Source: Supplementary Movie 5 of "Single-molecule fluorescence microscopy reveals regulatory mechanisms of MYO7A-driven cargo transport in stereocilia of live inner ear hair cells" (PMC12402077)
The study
The authors use light-sheet microscopy (diSPIM) at 37 °C to follow single unconventional myosin molecules in stereocilia, the actin-based protrusions on the apical surface of inner ear hair cells, in live explants of neonatal mouse vestibular epithelium. They ask how MYO7A's motor activity is regulated there.

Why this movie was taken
Full-length MYO7A can fold back so that its tail inhibits its motor. This hair cell, transfected by gene gun, expresses HaloTag-MYO7A-RK/AA, a mouse MYO7A with two tail missense mutations (p.R2127A, p.K2130A) designed to disable that autoinhibition. A small fraction of molecules is labelled with 0.3 nM JFX554 HaloTag ligand, the only signal reported. Single panel, single plane, greyscale shown inverted (dark = fluorescence). One frame per second, 100 ms exposure; the printed clock runs from 0 to 499 s. Bar 5 µm. Magenta circles, where present, are author annotations marking selected molecules. Labelled molecules can photobleach or go dark.

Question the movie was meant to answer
How do single molecules of this MYO7A mutant behave over time in the stereocilia of a live hair cell?

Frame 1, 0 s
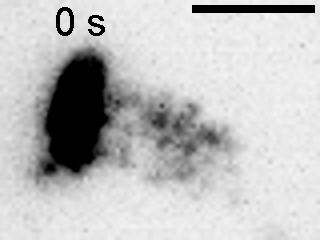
MYO7A is a myosin that walks on actin, and a stereocilium gives it a nearly ideal track: a rigid core of parallel filaments with their plus ends at the tip, so a plus-end-directed motor should climb from base to tip. In mature bundles MYO7A is known to concentrate near the upper end of the tip link, where it probably helps tension the mechanotransduction machinery, and its loss causes deafness and balance defects. In the folded state, the tail docks on the motor head and suppresses its activity. The RK/AA mutations should weaken that contact, so the movie probes whether released molecules bind actin, travel tipward and accumulate, or only visit briefly.

At time zero, the transfected cell holds most of its labelled MYO7A in a saturated mass about 5 µm long, probably the apical cell body, including the cuticular plate region, cut by the light sheet. From it the hair bundle extends sideways, where the mutant protein is already present as faint haze and discrete puncta, densest in the middle and distal bundle. Some puncta may be single molecules, while darker patches probably contain several. The mutant has therefore entered the stereocilia, but one frame cannot tell walking molecules from stationary or diffusing ones.

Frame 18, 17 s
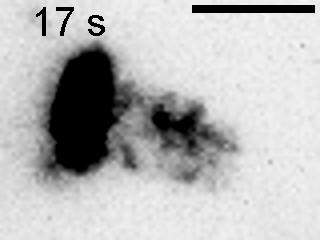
The mutant MYO7A stays concentrated in the same mid-bundle region for these 17 s, with no molecule I can follow climbing toward a tip. Two neighbouring patches, about 2 to 3 µm out from the cell body and roughly 1 µm apart, hold position while the fainter puncta around them flicker. That suggests a population retained there, probably bound to actin or to stereocilia partners, with other molecules exchanging or diffusing around it. Slow walking remains possible: purified mammalian MYO7A moves at around ten nanometres per second, so a step-by-step climb would cover only about 0.2 µm here and be lost among crowded molecules.

The patches strengthen modestly up to 14 s, then darken abruptly by 17 s. The bundle base and an oblique streak beside the cell body darken too, as the cell body's outline shifts, so tissue movement through the light sheet explains this jump better than sudden recruitment.

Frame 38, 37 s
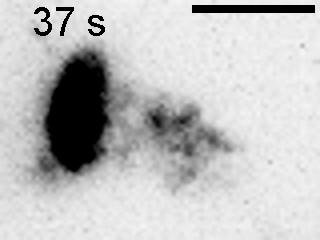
The mutant MYO7A remains held at the same sites in the bundle. The two mid-bundle patches keep their spacing from each other and from the cell body, and even merge into one dark band around 30 to 34 s, with no sustained march toward the tips. By 37 s both have faded sharply, but the bundle base has paled too, and the cell body's saturated outline has narrowed and shifted by a few tenths of a micrometre along with the bundle. A drop this fast and this widespread fits the tissue moving relative to the light sheet better than motors detaching together, and photobleaching alone would not move the outline.

Because the patches reappear in place after each fluctuation, they are probably a long-lived pool, bound to actin or to membrane or tip-link partners. Puncta also persist along the tapering distal strand, so mutant protein occupies that region, but nothing shows whether it walked or diffused there. Individual turnover within the patches is still unresolved.

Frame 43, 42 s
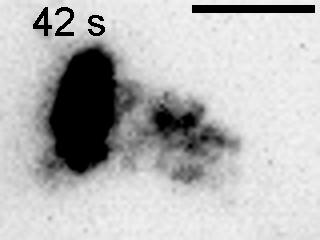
The retained MYO7A pool is still in place: the two mid-bundle patches stay pale until about 40 s, then darken strongly by 42 s at the same sites, still about 1 µm apart. This return rules out photobleaching or mass detachment as the main cause of the earlier fading. It supports a long-lived population, probably bound to actin or to membrane or tip-link partners, that moved partly out of the light sheet and back.

Fresh recruitment is a weaker explanation, because the bundle base and distal strand darken too, while the cell body's saturated outline broadens. The patches shift together by about 0.2 µm distally, almost all of it in the last two seconds, and the cell body's edge advances further, partly because its saturated outline fills in. At around ten nanometres per second, a purified MYO7A motor would cover only about 0.05 µm in these five seconds, so the shared displacement reports tissue movement and would hide any such walking. No puncta can be followed moving tipward relative to the patches, and turnover within them remains unresolved.

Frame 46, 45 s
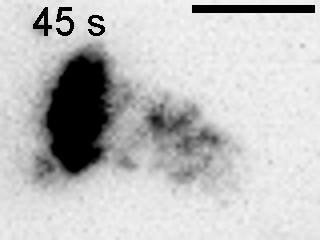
The retained MYO7A pool stays associated with its mid-bundle sites while the tissue swings back, undoing the displacement seen just before 42 s. Proximal and distal patches retreat together by about 0.2 µm, and they pale as the cell body's saturated outline narrows. This rate, about 70 nm per second, is several times that of purified MYO7A. Because every patch and the cell body move together, tissue motion explains it better than motors walking back toward the base.

The fading is uneven: the distal patch weakens by 43 s and the far end of the distal strand by 44 s, while the proximal patch stays strong to 44 s and pales by 45 s. Tilting of the bundle through the light sheet could do this, since neighbouring stereocilia would leave focus at different times, though some local unbinding or bleaching cannot be excluded. No single molecule can be followed along a stereocilium in these three seconds.

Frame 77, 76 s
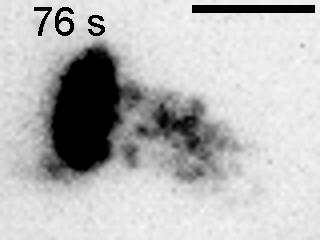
The mutant MYO7A pool stays in the mid-bundle through another half minute, but its distribution within that region changes. The proximal patch dominates up to 60 s and pales by 66 to 71 s. When the signal returns at 76 s, the pool just distal to it is as strong or stronger, extending as a chain of dark puncta. Tissue motion probably drives the overall rise and fall, since the bundle base and cell body outline change too, but this uneven recovery also allows local exchange of molecules, or tilting that brings different stereocilia into focus.

Nearer the cell body, a punctum barely visible at 71 s is distinct at 76 s in the same place, so it looks more like binding, or a bound molecule entering focus, than arrival by walking along the bundle. Purified MYO7A could walk about 0.3 µm in this time. The proximal patch does shift distally by roughly that much, but the cell body's edge advances at least as far, so the shift is not evidence of transport.

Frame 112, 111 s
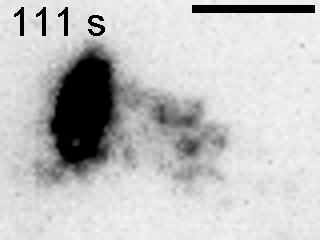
The mutant MYO7A pool stays in the mid-bundle but shifts its balance outward: the patch farthest from the cell body, already present at 76 s, is the darkest by 94 s and remains prominent to 105 s, while the proximal patch slightly weakens. Delivery by walking is not the obvious cause, because the distal patch keeps its spacing of about 1.6 µm from the proximal patch up to 94 s and does not advance relative to the cell body. Local binding, or tilting that brings other stereocilia into the sheet, is likelier.

The punctum that appeared near the bundle base by 76 s dims at 82 s but is distinct again at the same place around 83 to 86 s, and only fades by about 90 s. It therefore dwelt there for roughly 15 s without climbing, which fits a bound molecule ending in unbinding, bleaching or loss of focus. A tiny dot beside the proximal patch never shifts with the tissue and may be a camera pixel, so I would not count it as a bound motor.

By 111 s the whole bundle pales as cell body and patches retreat by 0.1 to 0.2 µm together, again pointing to tissue movement rather than mass detachment.

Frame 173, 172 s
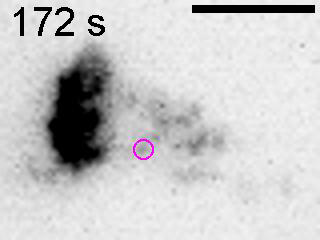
One mutant MYO7A molecule now appears to travel tipward along a stereocilium and then park, the first candidate transport event in the movie. From 129 s the authors' circle follows a faint punctum that starts beside the cell body, where weak signal already lingers from about 120 s. It moves distally by roughly 0.8 µm in 15 s, then gains no more than 0.1 to 0.2 µm between 144 and 172 s. The mid-bundle patches shift by less than 0.1 µm during the run, so tissue movement does not account for it. Directed, one-way motion fits plus-end-directed walking better than free diffusion, as expected if RK/AA frees the motor, and the hold of nearly 30 s suggests the molecule stays bound.

The pace of the run, about 50 nm/s, exceeds the 11 nm/s reported for purified dimerised human MYO7A, though MYO7A slides actin filaments at about 190 nm/s in gliding assays [PMC10982375]. Warmth or cellular partners might contribute, and the dim signal makes linking between molecules uncertain.

A second punctum switches on at about 161 s, roughly 0.5 µm from the parked molecule, and then keeps its place on the bundle. No approach along the stereocilium is visible, so it probably bound there directly or came out of a dark state. The mid-bundle pool recovers by 131 s but peaks below its level before 111 s, so some bleaching or net loss is likely. By 172 s it and the cell body fade together, mainly a focus change.

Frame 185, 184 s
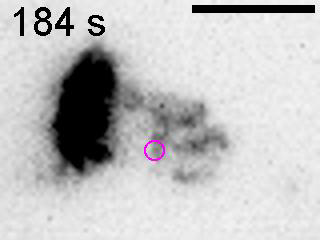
The tracked MYO7A molecule resumes its tipward travel, so its long hold before 172 s now looks like a pause rather than the end of a run. The circled punctum advances about 0.5 µm in 12 s, mostly between 172 and 178 s, holds from 178 to 182 s, then moves forward again. The mid-bundle patches shift distally by only about 0.1 µm over the same time, and the stationary punctum beside the track does not advance on the bundle. The molecule therefore gains about 0.4 to 0.5 µm relative to its surroundings, roughly 40 nm/s on average. Continued one-way motion strengthens the case for walking on the stereocilium's actin, though the punctum is so faint that the track leans partly on the authors' circle.

The pool and bundle base darken again by 174 s and further by 184 s. The fading at 172 s was therefore mainly a focus change, although the pool stays weaker than around 140 s, so bleaching may also contribute.

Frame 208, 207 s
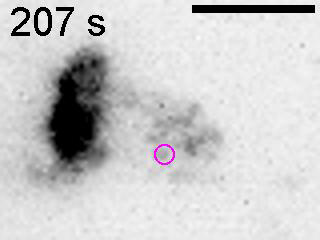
The tracked MYO7A molecule makes one more quick tipward step and then stops. The circled punctum gains about 0.3 µm between 184 and 188 s, then advances by no more than about 0.1 µm to 207 s, while the bundle shows no forward shift during the step. That step works out at roughly 80 nm/s; it may be fast walking, or mix walking with brief diffusion, a poor localisation at 184 s, or linking to a different molecule. With this step the second advance, from 172 to 188 s, covers about 0.8 µm, much like the first, so the molecule seems to alternate bursts of movement with long holds rather than walk at a steady pace.

The present hold suggests a molecule still bound, perhaps stalled on actin or held by a membrane partner, and it remains proximal to the main mid-bundle pool. The punctum is clearest at 192 s, when the pool darkens too. By 207 s both pale as the cell body's saturated outline breaks up and the bundle retreats by about 0.2 µm. That points to tissue leaving the sheet, so the punctum's dimming need not mean detachment or bleaching.

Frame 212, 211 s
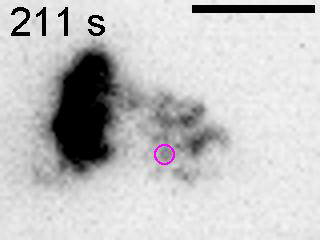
The tracked MYO7A molecule stays bound, or at least confined, at the same level of its stereocilium as the tissue returns to the light sheet. The circled signal persists through all four seconds, most distinct at 209 s and more diffuse by 211 s, so the dimming at 207 s was indeed not detachment or bleaching. It makes no clear advance: any shift is about 0.1 µm or less, while the distal patch moves outward by roughly 0.15 µm and the cell body's distal edge by 0.3 µm or more, partly because that outline fills in. The molecule therefore gains nothing on the bundle, consistent with a continuing pause.

The mid-bundle pool also reappears at its former sites. Proximal and distal patches darken in step, from 208 s to 211 s, while the cell body regains its solid outline over the same seconds. This shared return fits the whole bundle moving back into the sheet better than motors rebinding one site at a time.

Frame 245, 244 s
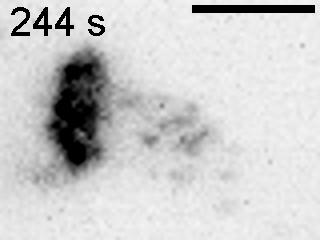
The record of the tracked MYO7A molecule ends here: its circle is last drawn at 214 s, and its signal falls to background within about a second. It had held its place for some 27 s, with no observed arrival at a tip. The mid-bundle pool is still in focus, and the stationary punctum less than 1 µm away remains, so loss of focus explains this poorly. Unbinding, bleaching or blinking is likelier.

The remaining mutant protein stays bound or confined. The patch on the neighbouring strand, present since the start of the movie, becomes more distinct at 222 s and holds its level through 238 s. A basal punctum, distinct at 233 and 238 s, shows no climb either.

The bundle fades at 228 s, recovers by 238 s, then pales sharply by 244 s as the cell body outline breaks up and the whole bundle retreats by nearly 0.4 µm. The stationary punctum stands out in the paler bundle at 244 s and shifts with it, as a molecule bound to its stereocilium should.

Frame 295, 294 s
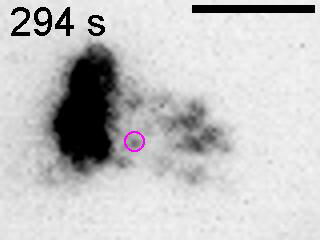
A second mutant MYO7A molecule appears to start moving tipward, which would make the earlier run less of an isolated event. The circled punctum starts beside the cell body at 284 s, creeps about 0.3 µm by 291 s, then jumps a further 0.4 µm or so by 294 s. The mid-bundle pool shifts distally by only about 0.1 µm meanwhile, so tissue movement explains little of it. Total progress of about 0.7 µm gives roughly 70 nm/s, in bursts like the first molecule. Walking on actin is plausible, but the jump takes only one or two seconds, so brief diffusion or linking two different molecules could give the same displacement.

Before this, the stationary punctum that appeared during the first molecule's pause vanishes abruptly at about 276 s, after nearly two minutes at one place on the bundle. So individual molecules can dwell that long and then unbind, bleach or go dark without climbing.

The retained pool keeps its level in the bundle, dips several times between 252 and 290 s, and is strong again by 294 s as the cell body's outline refills. A patch on a neighbouring strand also holds position. The earlier basal punctum is indistinct at 252 s, but signal returns at that level by 270 s, so the loss was partly focus.

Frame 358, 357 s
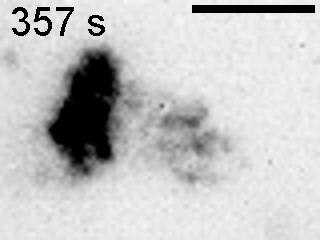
The second candidate MYO7A molecule stops, holds, and then disappears. Its circle ends at 298 s with little further advance, and a punctum remains at the same place until about 305 s, when it drops to background. The pool is still sharp then, so unbinding, bleaching or blinking explains the loss better than the whole bundle leaving focus. Like the first run, it ends well short of the main pool, with no observed delivery to a tip.

New molecules also join without a visible climb. Between 335 and 337 s a small cluster of signal switches on just proximal to the distal patch and holds its position to 357 s. Direct binding from inside the stereocilium, or emergence from a dark state, fits this better than walking from the base. It shows that labelled molecules at fixed sites can turn over.

The remaining mutant protein stays at its established levels, including the patch on the neighbouring strand, compact at 326 s and still in place at 357 s. Pool and cell body outline weaken at 315 s and again by 346 s, then recover, fitting tissue motion. By 357 s, however, the cell body is solid again while the pool remains paler than at 294 s. Bleaching or slow net loss probably contributes, although tilting could also separate the two, and the saturated cell body cannot report bleaching.

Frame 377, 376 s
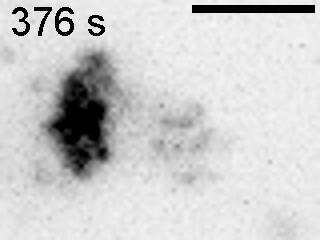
The mutant MYO7A stays bound or confined at its established levels, with no molecule I can follow climbing a stereocilium in these 19 s. The mid-bundle patches and the one on the neighbouring strand dip at 363 s, recover at 368 to 369 s as the cell body refills, then pale steeply to 376 s, keeping their arrangement throughout. The bundle itself shifts by less than 0.1 µm during that last drop while the cell body's outline shrinks, so the tissue has probably sunk out of the light sheet in depth rather than slid sideways. Neither motors walking baseward nor motors detaching together would shrink the cell body as well.

One end of the cell body falls below saturation by 360 s, largely refills at 369 s and fades again, which favours tilting, with bleaching possibly adding to it. The compact signal that appeared just proximal to the distal patch at 337 s is still at the same place at 376 s and stands out as the pool thins. It has made no progress in about 40 s, so it is probably one or a few molecules bound to their stereocilium.

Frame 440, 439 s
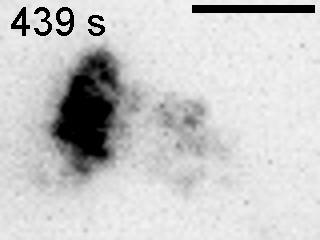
The mutant MYO7A still dwells at fixed levels in the bundle rather than streaming toward the tips. A compact spot in the distal patch, about 4 µm from the cell body, stays at nearly the same level from 376 to 418 s, then becomes indistinct by 428 s. Motors walking at the roughly 50 nm/s of the first run's bursts would have gained about 2 µm in that time. The spot that had dwelt just proximal to the distal patch since 337 s goes out abruptly at about 379 s. Such sudden endings after a static dwell fit unbinding, bleaching or a dark state, not departure by walking.

New signal also collects at the other end of the bundle. From about 394 s a diffuse spot sits beside the cell body at the base of the bundle, and it keeps its place to 439 s. It may be mutant MYO7A held at the stereocilia bases before entering them.

The pool partly recovers at 408 s, pales by 418 to 428 s, and returns by 439 s as the cell body refills and broadens, again fitting tissue motion. Even so, these recoveries reach well under half of the pool's early strength and the neighbouring strand is only haze. Bleaching or slow net loss has probably removed much of the visible pool, with residual tilt adding to it.

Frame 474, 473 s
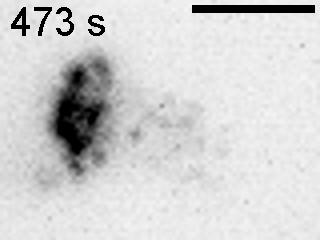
A third candidate tipward run appears, again brief and ending in a hold. The spot that had sat at the bundle base since about 394 s goes out just as a circled MYO7A punctum sets off from beside it at 453 s, so the runner probably came from there. The punctum moves distally by about 0.7 µm in five to six seconds. The mid-bundle pool shifts by only about 0.1 µm, so the pace along the bundle is roughly 100 to 140 nm/s, about ten times that of purified MYO7A dimers though within the speed of gliding assays (about 190 nm/s) [PMC10982375]. Walking on actin could fit, but at this speed brief diffusion before rebinding, or linking two molecules, is as plausible.

The molecule then gains nothing from 459 to 471 s. At 473 s, a distinct but uncircled punctum, probably the same one, has retreated about 0.3 µm, close to the retreat of the mid-bundle patches. It is therefore probably bound and carried by the tissue rather than walking baseward.

The pool and neighbouring strand darken again by 462 s and fade by 473 s with the cell body, fitting focus change. The recovery is partial, however: the pool remains far weaker than in the first minutes, so bleaching or net loss is still needed to explain its paleness.

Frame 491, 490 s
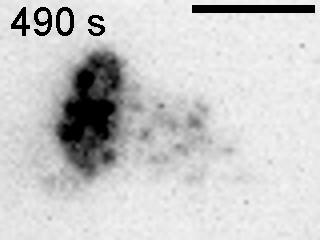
The third candidate molecule now behaves as bound cargo of its stereocilium, not as a motor making progress. Its punctum can be followed near the bundle base throughout these 17 s. It shifts distally by about 0.4 µm overall, but the mid-bundle patches shift by 0.3 to 0.4 µm, so it gains at most 0.1 to 0.2 µm on the bundle, close to what I can measure. At the pace of its brief run, 100 nm/s or more, it would have advanced well over 1.5 µm. It is probably stalled on actin or held by a membrane partner, and its proximity to the base shows that MYO7A-RK/AA can dwell outside the main pool.

That pool returns at its established sites, with compact spots on the neighbouring strand and a faint one farther out by 487 to 490 s. The fading at 473 s was therefore largely reversible. The cell body's saturated regions also change every few seconds, most simply because tissue is moving through the sheet. No molecule is seen reaching a tip.

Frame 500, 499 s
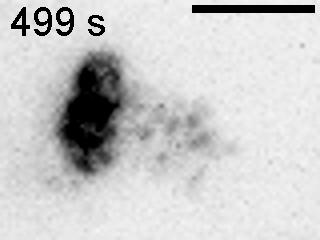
The mutant MYO7A ends the recording as it spent most of it, held at fixed levels in the bundle. The third candidate molecule stays within about 0.1 µm of its site near the bundle base, blurring at 492 s but distinct again from 494 s. At the pace of its brief run it would have added nearly 1 µm, so it still looks bound and stalled, or tethered to a partner.

A patch beside the distal one is pale at 490 s and among the darkest at 499 s. It was already visible at 492 s, then faded and returned as the cell body's outline changed, so focus explains it better than delivery. A spot farther out, over 4 µm from the cell body, peaks at 497 s without advancing.

Across the movie, RK/AA molecules mainly dwell, some for a minute or more before vanishing abruptly, with a few short, uncertain tipward runs that end in holds and no observed tip arrival. The bundle's visible pool has fallen to about a third of its early strength, much of it probably bleaching. Without wild-type MYO7A for comparison, this movie alone cannot show that lost autoinhibition causes those runs.

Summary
MYO7A is an actin-based motor, and each stereocilium's actin core points its plus ends at the tip, so an active motor should climb from the base. In this cell the RK/AA mutant, designed to escape autoinhibition, was already in the bundle at 0 s, though most labelled protein stayed in the cell body. Throughout, the main population dwelt about 2 to 4 µm out from the cell body, probably bound to actin or to membrane or tip-link partners. Repeated fading and recovery, as at 37 to 42 s and 207 to 211 s, mostly reflected tissue moving through the light sheet. Three faint molecules made candidate tipward runs in bursts. The first advanced about 0.8 µm at 129 to 144 s, paused, advanced as far again at 172 to 188 s, held, and vanished at about 215 s. The second advanced about 0.7 µm at 284 to 294 s, held, and was lost near 305 s. The third left the bundle base at 453 s, moved 0.7 µm by 459 s and then held to 499 s. Other molecules appeared, dwelt and vanished at one place (161 to 276 s, 337 to 379 s). None was seen reaching a tip. The pool's brightest moments fell to about a third of their early level, so bleaching or net loss added to the focus changes.

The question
The movie answers this partly. Most visible RK/AA MYO7A stays at fixed levels (0, 76, 376 and 499 s), and single puncta can dwell for 40 s to nearly two minutes before going out abruptly. A few molecules move tipward in short bursts of about 0.3 to 0.8 µm, at roughly 40 to 140 nm/s after allowing for tissue drift, separated or ended by holds. The best case is 129 to 215 s; 284 to 305 s and 453 to 499 s are weaker. Faint signal and reliance on the authors' circles leave diffusion or mislinked molecules possible, especially for the fastest bursts. The movie therefore supports occasional, stepwise directed motion, but not sustained delivery to tips. With no wild-type or motor-dead comparison here, it cannot attribute the runs to lost autoinhibition.

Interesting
First, the mutant pool keeps its level in the bundle for 499 s while individual molecules come and go within it. It could mark upper tip-link sites, or the tips of shorter stereocilia that I cannot distinguish here. Persistence is fairly certain; the site's identity is a guess, and bleaching hides the true turnover (the study's HaloTag-actin control bundle also lost about 40% of its signal in 180 s). Co-imaging actin and harmonin or SANS, with bleaching recovery, would test location and turnover.

Second, the candidate runs alternate with holds and stop short of the main pool, and the third molecule then shifts with the tissue (473 to 499 s). Molecules may switch between walking and anchoring. I am fairly confident of the holds, less of the switch. Faster imaging with a bundle reference, plus mutants lacking motor activity or partner binding, would test it.

Third, the pace within bursts is several times the 11 nm/s measured for purified dimerised human MYO7A, yet below the roughly 190 nm/s of actin gliding assays [PMC10982375]. Warmth, partners or teams of motors might speed it, or the bursts may include brief diffusion between binding sites; my confidence is low. Drift-corrected tracking against wild-type, and purified RK/AA motility at 37 °C, would help.

